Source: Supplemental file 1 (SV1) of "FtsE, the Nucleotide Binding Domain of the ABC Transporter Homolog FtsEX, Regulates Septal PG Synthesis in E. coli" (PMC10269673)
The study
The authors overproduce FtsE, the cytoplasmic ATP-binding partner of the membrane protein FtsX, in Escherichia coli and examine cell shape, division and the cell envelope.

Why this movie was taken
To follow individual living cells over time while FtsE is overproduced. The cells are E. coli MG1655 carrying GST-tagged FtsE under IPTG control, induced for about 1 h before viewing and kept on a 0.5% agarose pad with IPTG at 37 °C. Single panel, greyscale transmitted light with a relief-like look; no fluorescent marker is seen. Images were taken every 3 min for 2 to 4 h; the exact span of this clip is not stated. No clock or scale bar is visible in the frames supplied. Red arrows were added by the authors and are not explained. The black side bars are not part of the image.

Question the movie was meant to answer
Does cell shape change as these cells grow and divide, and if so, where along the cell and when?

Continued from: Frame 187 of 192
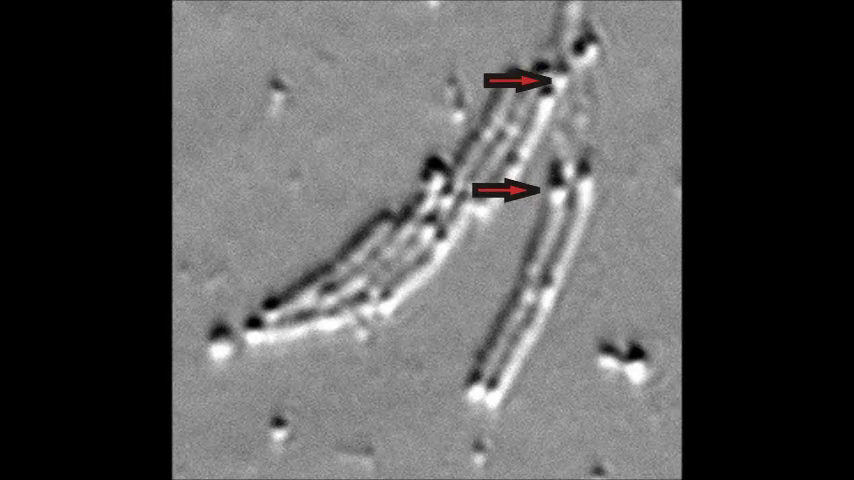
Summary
E. coli elongates by adding side wall, then a septal ring redirects synthesis inward and amidases, regulated partly through FtsEX and EnvC, cut the daughters apart. With GST-FtsE overproduced, most rods here kept doing both. The filament began slowly, gaining about 10% by frame 37. Its midcell site kinked by frame 61 and had parted by frame 85. The daughters then slid past each other as they grew, at first with their outer poles held in place. The lower daughter developed a step at midcell and a notch near the middle of its upper half (frames 103–133). The step became two separate poles by 187, and its lower half gained a new mark. The paired rods elongated, notched at midcell (85–133), stepped out of line there in the lower rod (133–145) and bent at new sites (145). They then parted repeatedly (163–187) into a bundle of cells. The short notched cell stayed joined and almost stopped growing. The clip holds only 31 different images, each repeated for about six frames, so at 3 min apart it spans about 90 min. The growth of unrelated cells speeds up and slows down together from image to image, so the images are probably unevenly spaced; I therefore give times as frames.

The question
Partly answered. Shape does change, but locally and mainly where cells prepare to divide or separate: at midcell in the filament (61–85), at midcell and the upper notch in its lower daughter (103–133), and at the bends of the paired rods (133–187). These sites appear during elongation, before the segments part. Between them the rods show no obvious change in width. A slight one-sided swelling between the arrows (115–133) was less obvious by 139, and no rod ballooned. One lobe of the short notched cell did broaden, mostly by frame 37, but tilting off the pad would look similar. Relief contrast cannot cleanly distinguish a bulge from a bend or septum. Without uninduced cells, the movie cannot show that excess FtsE causes these changes. Ordinary septation and growth strain could produce many of them, and ordinary E. coli daughters on agar also slide side by side (PMC2818839).

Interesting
First, the filament lengthened by about 40% over frames 1–85, while the lower paired rod lengthened by about 85%; over 109–133 both gained about a quarter. Because the cells share the same images, uneven spacing cannot explain this catching up. It could be recovery from stress or falling FtsE per cell. The difference is fairly certain, the cause is not. Single-cell growth curves with fluorescent FtsE, with and without IPTG and with recorded times, would test it.

Second, new bends appear in the paired rods (145) before the earlier halves have slid apart. Septal cutting may lag behind septum formation, or closed septa may simply adhere; in the lower rod the halves had already stepped out of line. I am moderately confident of the order. Successful cutting does not prove that FtsEX is working normally, because the NlpD–AmiC system can also separate cells (PMC7343993). Labelling FtsZ, membrane and new peptidoglycan, plus a cytoplasmic bleaching test, would show when compartments close. Repeating the experiment without NlpD, and with FtsE that cannot bind ATP, would test the role of FtsE.

Third, the short notched cell stays joined with little growth while its neighbours divide. The arrest is clear; high FtsE or prior damage are guesses. A viability dye and single-cell FtsE measurements would help distinguish them.

